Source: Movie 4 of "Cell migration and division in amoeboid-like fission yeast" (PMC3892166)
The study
The authors work with fission yeast (Schizosaccharomyces pombe) lacking pck2, a protein kinase C homologue needed to make cell wall glucans. The wall is digested with enzymes and the cells are left to recover in osmotically stabilised medium, where they rebuild only a weak or partial wall (called RP-pck2Δ cells). The authors ask how this wall defect affects cell shape and behaviour.

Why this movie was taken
It is a long observation of RP-pck2Δ cells on an agar pad. It is a single bright-field view with no fluorescent marker, so grey levels show only optical contrast. One image every 30 min, 23 h in total. The medium contains an osmotic stabiliser, probably 1 M sorbitol, though this is not stated for this movie. Microscopy was generally at 25°C. No clock or scale bar is printed in the frames shown.

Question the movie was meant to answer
How do the shape, position and number of these wall-defective cells behave over many hours on agar?

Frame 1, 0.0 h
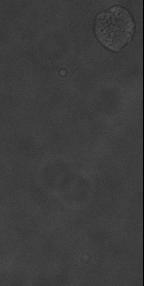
A fission yeast cell normally keeps its rod shape because a stiff wall of α- and β-glucans holds in its turgor, while microtubules and the polarity machinery direct actin-dependent secretion and wall synthesis to the tips. In other work, Pck2, acting downstream of Rho GTPases, supports the glucan synthases and the cell-integrity MAP kinase pathway. The RP-pck2Δ cell has lost its original wall to enzymes and, without Pck2, rebuilds only a weak or partial one. The osmotic stabiliser lowers the pressure difference that would otherwise burst it. The experiment asks what growth, division and position look like over a day when the wall can no longer impose a shape.

At the start, one cell lies on the agar, and it has no rod axis or recognisable tips. It is broadly rounded, as expected when membrane tension and pressure outweigh wall stiffness, but it is not a perfect sphere: a shallow notch and a blunter end suggest that residual wall or cortex still constrains it unevenly. Its sharp, continuous edge and densely granular cytoplasm suggest that it is intact, though a still image cannot prove it is alive. No septum is evident. The agar away from it holds no other clear cell, so there is ample free space around it.

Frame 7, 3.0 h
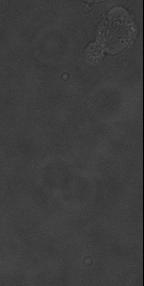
The weak wall appears to have given way at one place on the cell's flank, letting cytoplasm push out as a bulge. For about 1.5 h the cell stayed rounded and its notch smoothed out, so whatever made the notch was not a lasting constraint. A small bulge then appeared by 2.0 h and by 2.5 h had become a round, granule-containing lobe on a narrower neck. Only one site yielded, and the rest of the cell kept its form, which suggests that the remaining wall is uneven. Pressure probably drove the flow through a gap, as in a bleb. Local actin-directed growth or an unequal division is also possible, but no septum or separation is visible.

By 3.0 h the lobe's edge is indistinct. It may have flattened, leaked or left focus; the main cell's edge is also fainter, so lysis cannot be concluded. Part of another cell or its debris now shows at the field's upper border.

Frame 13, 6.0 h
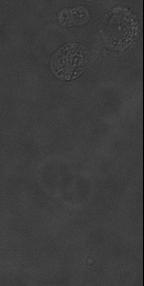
The cell has pushed much of its new volume into the lobe, which now looks like a separate body. By 4.0 h the lobe had a crisp edge and a curved, two-part form, so it had not leaked at 3.0 h. Its far part then swelled and rounded while the part next to the parent faded and shrank to a small granular remnant by 5.5 h. At 6.0 h no clear bridge is visible, only a faint granular trace where the connecting part lay. The near part therefore acted as a conduit and emptied, and the trace is possibly its leftover envelope.

The parent outline shrank little compared with the lobe's gain, which suggests growth as well as cytoplasmic transfer, although flattening could add area. Such slow, sustained extrusion fits a simple bleb poorly. Pressure, and possibly directed secretion, probably drove material through a yielding wall. How the neck narrowed is not shown; in wall-deficient L-form bacteria, surplus surface relative to volume is enough to drive proliferation (PMC4510147), and something similar may help here. No septum is visible, but a faint one or a thin out-of-focus bridge remains possible, and nuclear inheritance is unknown. The parent's granules now lie mostly on the side away from the exit.

Near the upper border, another cell came into view from 3.5–4.0 h, enlarged and became two-lobed, so budding-like deformation may recur.

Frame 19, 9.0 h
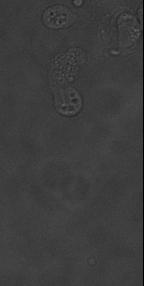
The first lobe has now repeated its parent's behaviour: its weak surface yielded at the end away from the upper border, and cytoplasm moved through. It elongated until 7.0 h, showed a small granular bulge at 7.5 h, and by 8.0 h fed a round, sharp-edged body. The source narrowed as the new body filled, so this fast phase was probably mostly pressure-driven transfer rather than new growth; the later change was small. The new body holds large dark inclusions, perhaps vacuoles or lipid droplets. The source lost its crisp edge and is elongated and granular at 9.0 h, so it may be flattening, extruding again or leaking. Separation is not clear.

The two-lobed cell was not dividing as it might have seemed: one lobe enlarged while the other thinned to a tail and faded, leaving one oval body. In the parent, a clearer contour now lies inside its faint outline, possibly protoplast withdrawn from residual wall. Such one-sided transfer relocates cytoplasm without necessarily making more cells.

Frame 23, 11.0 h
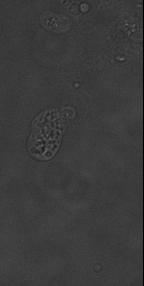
The cell has escaped twice in series: the round body that filled by 8.0 h has itself yielded on its flank, and nearly all the contents have passed through it into a newer body. At 9.5 h the source was still broad and granular, with a side lobe, and the round body lay beyond it. By 10.0 h the source had emptied. A granular body now occupied the round body's place, allowing for slight field drift, and a new sharp-edged body about 1.3 times as wide had appeared beside it across a narrow neck. The round body thus became a conduit within half an hour. By 10.5 h only a small granular knob remained of it, inside a faint arc that matches its former edge and is probably its emptied wall, while the receiving body was larger, oval and full of granules. Such speed makes pressure-driven flow through narrow necks likelier than growth as the main cause. A small bead stayed near the source's old site, so the cell's displacement exceeds the drift.

The granular source of 9.0 h was therefore a late-emptying part of one cell, not a leaking one. Repeated escape from weak wall could thus produce stepwise movement without adding cells. By 11.0 h the body had elongated and its small knob persisted.

The oval cell near the upper border also lost contrast, its granules gathered toward one side, but emptying cannot be told from defocus.

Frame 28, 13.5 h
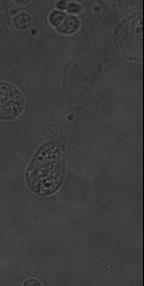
The cell has escaped its casing again, moving on in the same direction, away from the upper border. A tapering, granule-filled rear was still behind the new front lobe at 12.0 h, but by 12.5 h nearly all the cytoplasm filled a smooth pear-shaped body, with only a dark remnant near the old site. Little moved afterwards, so a fast transfer followed a slower build-up, as expected if a weak wall yields at the front and pressure empties the rear. The new body is somewhat broader than before, so growth may refill it between escapes, though flattening could contribute.

Faint, granule-poor outlines trail behind it across earlier positions, strengthening the idea that the cell sheds empty wall. New wall deposited around the rear might favour forward escape, but that is a guess.

The oval cell near the upper border regained a crisp edge, so its earlier fading was mainly defocus; by 13.5 h a line divides it, a possible septum or a fold between lobes. A granular rounded body also extends in from the side, suggesting a neighbour moves similarly.

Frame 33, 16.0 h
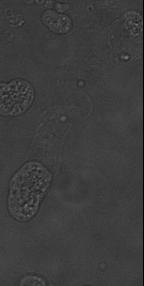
The cell has taken another forward step, this time without a narrow-necked bud. It held its pear shape until about 14.5 h and shifted only slightly by 15.0 h; its blurred edge then was defocus, since its neighbours faded too. By 15.5 h the front had advanced behind a tapered rear, and by 16.0 h the rear had rounded up and followed. The net advance, allowing for field drift, is under half a cell length with little obvious size gain, so cytoplasm mainly relocated. Probably the wall yielded over a broad front; the shallow dent on one flank could be residual wall gripping the cell. Two successive empty outlines behind it strengthen the shed-casing interpretation.

The cell entering from the side also advanced and gained a notch, suggesting uneven yielding there too. The line across the oval cell near the upper border is gone and one body remains, so a fold or overlapping lobe is likelier than a septum, although focus changed.

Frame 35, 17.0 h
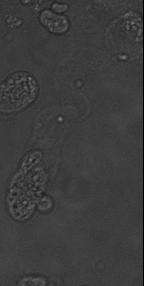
The cell's envelope has yielded at two new places, so escape is not confined to the front. By 16.5 h its rear had pushed back about a tenth to a sixth of a cell length toward the shed casings, becoming a narrow granular lobe by 17.0 h, while the front stayed put. Between 16.5 and 17.0 h a smooth round bud also emerged beside the earlier flank dent. Its few granules and narrow base suggest a fresh, pressure-driven bleb through a local gap, though polarised secretion could contribute. The rough outline and dark, probably vacuolar, inclusions suggest uneven tension or contraction; the sharp bud edge argues against wholesale lysis.

This weakens the guess that new wall around the rear favours forward escape, and the dent may mark a weak site rather than a grip.

The cell at the side margin lost its notch and advanced slightly. Near the upper border, the original parent of 0.0 h is still at its starting site: its granules are gathered on the side away from its first outlet, within a large, granule-poor outline that is possibly its own loosened casing.

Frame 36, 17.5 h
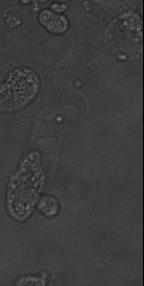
The flank bud has become the cell's main outlet, while the rear lobe has stalled. Over this half hour the bud widened by roughly 40% and took in granules and a few larger inclusions, yet its base stayed narrow. Cytoplasm, not just clear fluid, is therefore probably passing through a small gap that has not torn wider. The parent's bud-side flank drew in slightly while its front stayed put, which fits pressure-driven transfer, though growth could add to it. Animal-cell blebs usually retract within minutes; this bud persisted and enlarged, so it looks more like the start of another escape, now sideways. Whether the whole cell will follow is still open, and no septum is visible.

The cell at the side margin bulged toward the upper border and its granules gathered there, leaving a granule-poor zone behind. This suggests a similar internal shift, perhaps with the protoplast withdrawing from its wall. The cell at the lower border also became irregular, with a small projection at one end.

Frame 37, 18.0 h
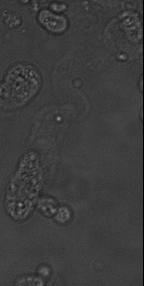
The sideways outlet has yielded in turn, so escape is now happening in series: parent, first bud, then a second round bud at the end farthest from the parent. The first bud kept roughly its size while the second reached about three-quarters of its width, so expansion shifted from the whole bud to one spot. Probably the first bud's surface had stiffened, perhaps by depositing some wall within the hour, and pressure then opened its weakest patch. Tip-directed secretion, or a constriction dividing one lengthening bud, could give a similar form. Granules fill both lobes, so cytoplasm is moving outward, but the parent has not visibly emptied and its front and rear stayed put. The cell has not yet relocated, and no septum is clear.

The lower-border cell's projection has become a small round bud, a similar local yielding. In the side-margin cell, granules have spread back through much of the body, which weakens the earlier suggestion that its protoplast was withdrawing.

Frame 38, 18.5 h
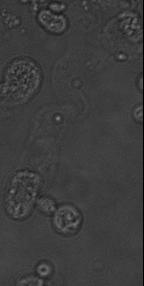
The cell is now emptying through its two-bud chain, drawing in its rear to fill the outermost lobe. The parent shortened by roughly 30% as its rear retreated past the ground gained by the 16.5–17.0 h lobe, while its front stayed put. Meanwhile the terminal bud widened about 1.7-fold. These outline changes roughly match, so transfer of existing cytoplasm probably dominates over growth, although cell thickness is unknown. The first bud did not swell and acts as a conduit. Its surface may have stiffened, leaving the newest, probably least walled surface to expand under the shared pressure. Coarse, perhaps vacuolar, inclusions now fill the terminal body, so the necks probably pass more than clear fluid.

The 18.0 h view that the parent had not emptied no longer holds: sideways relocation has begun, though most of the parent remains and no septum is clear.

The lower-border cell's bud also enlarged slightly, while the large side-margin cell changed little.

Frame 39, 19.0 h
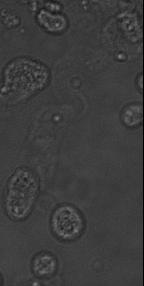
The extruding cell now appears to have split in two: the first bud has emptied, leaving the parent and terminal body as separate, granule-filled bodies with no visible bridge. The terminal body's outlined area grew by roughly 30%, no more than the first bud's area, while the parent changed little, so the conduit's cytoplasm probably flowed outward. If the bodies are spheroidal, however, the terminal body's volume rose by about 40%, more than the first bud could hold. The parent may therefore have fed it briefly before their link narrowed or sealed, or growth added to it. A faint arc at the first bud's old site may be its emptied wall. The parent has not followed, so extrusion can partition a cell as well as relocate it. No septum is evident, but a thin thread could be missed, and whether both bodies carry a nucleus, and so count as viable daughters, is unknown.

The lower-border cell took the other course: its bud enlarged while its visible source nearly emptied. The large side-margin cell bulged inward, leaving a granule-poor rear, so local yielding continues there too.

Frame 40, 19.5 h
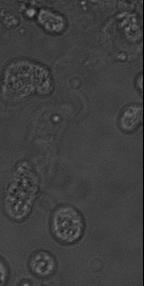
The parent cell has yielded at its rear again, pushing a narrow, granule-packed lobe back toward the shed casings while its front stays put. The rear gained roughly a tenth of the cell's length, and shoulders now mark where the lobe leaves the wider body. With the sideways route apparently closed, internal pressure has probably opened another weak patch, perhaps the site that yielded at 16.5 h. The granules reach well into the lobe, so cytoplasm is moving rather than clear fluid alone. The uneven outline also allows for contraction or local wall loss, and nothing shows whether this lobe will become an outlet.

The terminal body stays round, smooth-edged and separate, with only slight enlargement, which supports the split proposed at 19.0 h. No bridge is visible, but its nuclear content remains unknown.

In the large side-margin cell, the inward bulge has become a distinct lobe bounded by a notch, yet granules again occupy the formerly clear rear. That rear was therefore not permanently emptied; its contents are being redistributed within one cell.

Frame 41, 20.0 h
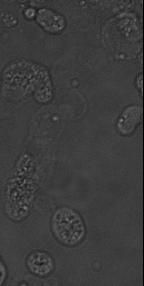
The parent cell keeps feeding its rear lobe, so the site that yielded at 19.5 h is becoming a sustained outlet. The lobe advanced by a further tenth or so of the cell's length toward the shed casings and is packed with granules, while the front has neither moved nor visibly narrowed. Transfer has therefore not begun to empty the parent. Pressure through a lasting weak patch is probably the driver, though some growth or flattening may supply the added area.

The terminal body has become slightly more oval with little change in size and still shows no bridge. Its cytoplasm looks finer-grained, but focus also shifted, so internal reorganisation cannot be inferred.

In the large side-margin cell, the notched lobe has lengthened away from the upper border as a granule-filled finger, while the region behind the notch is granule-poor again. Cytoplasm is probably moving into this lobe, although earlier granule-poor zones refilled, so the emptying may again prove reversible.

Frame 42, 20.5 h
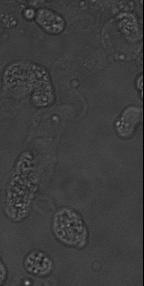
The terminal body, apparently separate since 19.0 h, is now yielding at a place of its own: a small, smooth bulge has appeared at the end facing away from the parent and the emptied first bud. The rest of its outline changed little, so the weak patch is local. The bulge is only about a quarter as wide as the body and still broadly joined to it, so it probably marks the start of pressure-driven extrusion, though tip-directed growth could look similar. If the body really is detached, it carries its own pressure and the same wall defect. That does not show that it inherited a nucleus.

The parent's rear lobe has nearly stalled. The shoulders at its base softened into a tapered outline while the front stayed put, so it has not become an emptying outlet, which weakens the 20.0 h reading of a sustained one.

In the large side-margin cell, the granule-filled lobe advanced slightly and broadened, and the zone behind its notch stayed granule-poor, consistent with continued transfer.

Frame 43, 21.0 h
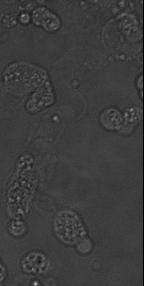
The parent cell has opened a new outlet at its front, the end that had stayed put since 16.5 h. A round bud about two-thirds of the cell's width now sits there on a narrow neck and already contains some granules. The rear lobe keeps its granules and has not advanced, so the wall can yield at either pole and the parent has no fixed direction of escape.

The terminal body's bulge has grown into a round bud nearly half the body's width, confirming local extrusion. Unlike the parent's bud, it is smooth and almost free of granules. Fluid cytoplasm probably entered first, while a small gap or the cortex held back larger organelles. The body has shrunk only slightly, so little has moved yet.

A cell near the opposite side margin has also opened an outlet: a smooth-edged round body has emerged from the end facing away from the margin, while coarse granules are packed in the older part behind it. The large side-margin cell's lobe lengthened obliquely. Near-simultaneous yielding might reflect a shared osmotic change, but coincidence is equally possible. No septum is clear.

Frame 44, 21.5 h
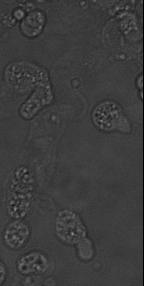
The parent cell is now draining forward through the outlet that opened at its front. Its rear has drawn in by roughly a fifth of the body's length, undoing much of the rear lobe's advance, while the front bud has widened by about a third and filled with coarse granules. Loss at one end and gain at the other fit pressure-driven transfer through the still narrow neck, with the newest, probably least walled surface expanding. Most of the parent has yet to follow.

The terminal body's bud lengthened with little widening and still lacks granules, while the body's outline shrank by about a tenth. Fluid is therefore probably passing out while the neck or cortex keeps excluding organelles, although the bud's side wall may also be stiffening or growth may be directed to the tip.

Near the opposite side margin, the new round body enlarged and collected the granules, leaving the older part as a clear, tapered tail, so most of that cell's organelles have moved through its outlet within half an hour. The large side-margin cell's lobe also lengthened. No septum is visible.

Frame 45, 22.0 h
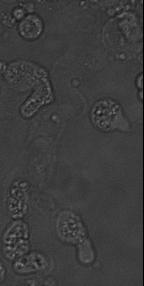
The parent cell keeps draining through its front outlet, and the bud is now lengthening instead of swelling. The rear drew in by about another quarter of the parent's length, while the bud grew nearly half as long again at almost unchanged width and reached the lower-border cell. Loss and gain again roughly match, and coarse granules fill the bud, so pressure-driven transfer through the persistent neck remains likely. The bud's flanks may already have stiffened, leaving its far end to yield; contact could now deflect it. A line crosses the bud, but a constriction, fold or overlap is as plausible as a septum.

The terminal body's granules have pulled away from its far edge and gathered toward the neck, with a few at the bud's base, although the outline barely shrank. Larger organelles may be starting to pass, so their exclusion looks partial; a focus shift may exaggerate the clear rim.

Near the opposite side margin, the clear tail narrowed slightly, while the large side-margin cell's lobe has nearly stalled.

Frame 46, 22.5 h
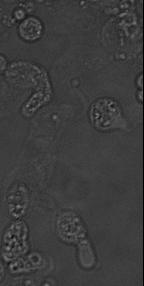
The parent cell's transfer into its front bud has slowed. Its rear edge drew in by only about an eighth of the remaining length, against roughly a quarter in the half hour before, and the front bud enlarged slightly, mainly at its far end beside the lower-border cell. Granules look sparser toward the shed casings and crowd near the neck, but the rear keeps its width, so a focus change or local rearrangement explains this as well as emptying. The neck looks narrower. Sealing there could split the cell, but granules still lie on both sides and no septum is clear. The line across the bud at 22.0 h is gone, so a fold or overlap is likelier than a septum.

The terminal body's bud lengthened by roughly a fifth with little widening and remains mostly granule-free, so its tip still yields while its neck holds organelles back. Granules again reach the body's far edge, which weakens the 22.0 h idea that they were moving toward the outlet.

The lower-border cell has narrowed inside a faint outer arc and extends away from it beneath the front bud, as if leaving its own casing. A ring-like round structure, perhaps a vacuole or small bud, marks the end near the arc. The large side-margin cell's lobe stays stalled.

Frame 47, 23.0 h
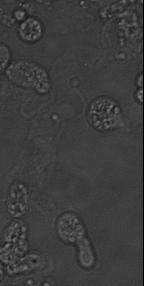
The large side-margin cell has reversed its flow, drawing the granule-filled lobe it had pushed out since 19.0 h back into its main body. A faint, empty outline now marks where the lobe lay, so the cytoplasm probably left stiffened wall behind. The body it borders at the field's margin enlarged markedly, so a newer, softer outlet there may have drawn the contents back; a link between them is not clear. Extrusion is therefore reversible, and the lobe had paused, not settled.

The parent's remaining rear has stopped drawing in and holds granules throughout, and a dark boundary separates it from the front bud. Transfer has therefore ceased, and the neck may have closed and split the cell. A septum is not resolved, focus shifted, and nuclear inheritance remains unknown. The front bud has become irregular against the lower-border cell, whose ring-like structure is no longer distinct.

The terminal body's bud stopped lengthening and remains mostly granule-free. The body itself covers about a quarter less area than at 21.0 h, although its edge is sharper now, so fluid has probably left it while most organelles stayed behind. The movie ends with cells partitioned and displaced, without clear evidence of septum-based division.

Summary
Without Pck2, the rebuilt wall is too weak to impose a rod shape. Cytoplasm, probably pushed by turgor, escapes wherever the wall yields. The new surface expands and probably stiffens, then yields elsewhere, while growth likely adds volume. Unlabelled images cannot separate pressure from directed secretion.

The rounded cell bulged at 2.0 h, and by 6.0 h the lobe looked like a separate body, while the original parent stayed at its starting site. The lobe extruded a round body by 8.0 h. By 10.0 h the lobe had emptied and the round body had budded in turn; by 10.5 h nearly everything lay in this third body. The cell advanced again by 12.5 h and 16.0 h, leaving faint outlines that are probably shed wall. From 16.5 h it yielded at its rear and flank. The flank bud formed a two-bud chain by 18.0 h, whose middle emptied by 19.0 h, leaving two apparently separate bodies. The terminal body budded from 20.5 h. The rear part tried its rear again, then drained through its front from 21.0 h, and a dark boundary separated the two parts at 23.0 h. Meanwhile the large side-margin cell pushed out a lobe and withdrew it.

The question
The movie answers clearly for shape: cells never became rods, but changed through round, pear-shaped, lobed and beaded forms (0.0, 13.5, 18.5, 20.5 and 23.0 h). It answers fairly clearly for position: the followed cytoplasm moved about four starting-cell lengths in steps by extruding and emptying its rear, with outlines marking earlier sites at 13.5 and 18.5 h. The field's drift is much smaller, and no steady crawling is evident.

For number the answer is partial. Extrusion appeared to partition cells by 6.0, 19.0 and 23.0 h, but other lobes emptied or were withdrawn. Cells also crossed the borders, no septum was resolved, and without nuclear markers viable daughters cannot be counted. The study's other movies are described as showing division of such cells without a septum, so partition here could be real division.

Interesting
First, the cell seems to move by leaving its wall behind. The faint outlines match the places and shapes of earlier bodies (one arc fits the round body of 9.5 h), and in a DIC movie of the same study the cell body pulls away inside an outline that stays behind while the front expands. Displacement would then need no adhesion-based crawling. I am fairly confident that the outlines are shed casings, less so that they are glucan. Glucan or lectin staining with a membrane marker would test this, and changing sorbitol concentration would test the role of pressure.

Second, the newest bud often expands while the older one becomes a conduit and empties (3.5–5.5, 9.5–10.5 and 18.0–19.0 h), suggesting that fresh surface stiffens within an hour or two. I am fairly sure of the pattern but less of its cause. Pulse-labelling wall, inhibiting glucan synthesis and imaging actin and secretion markers could separate wall maturation from polarised growth.

Third, the terminal body's bud stayed mostly granule-free from 21.0 to 23.0 h, although other buds filled with granules, while the body behind it lost about a quarter of its outlined area. Fluid may pass a neck or cortex that sieves organelles, so extrusion could make unequal or anucleate fragments. Delay is also possible: in a DIC movie of the same study a bud that began clear gained granules later. Exclusion over these two hours looks fairly convincing, but its mechanism is speculative. Nuclear, mitochondrial and actin markers, latrunculin treatment and photobleaching across necks would test it.

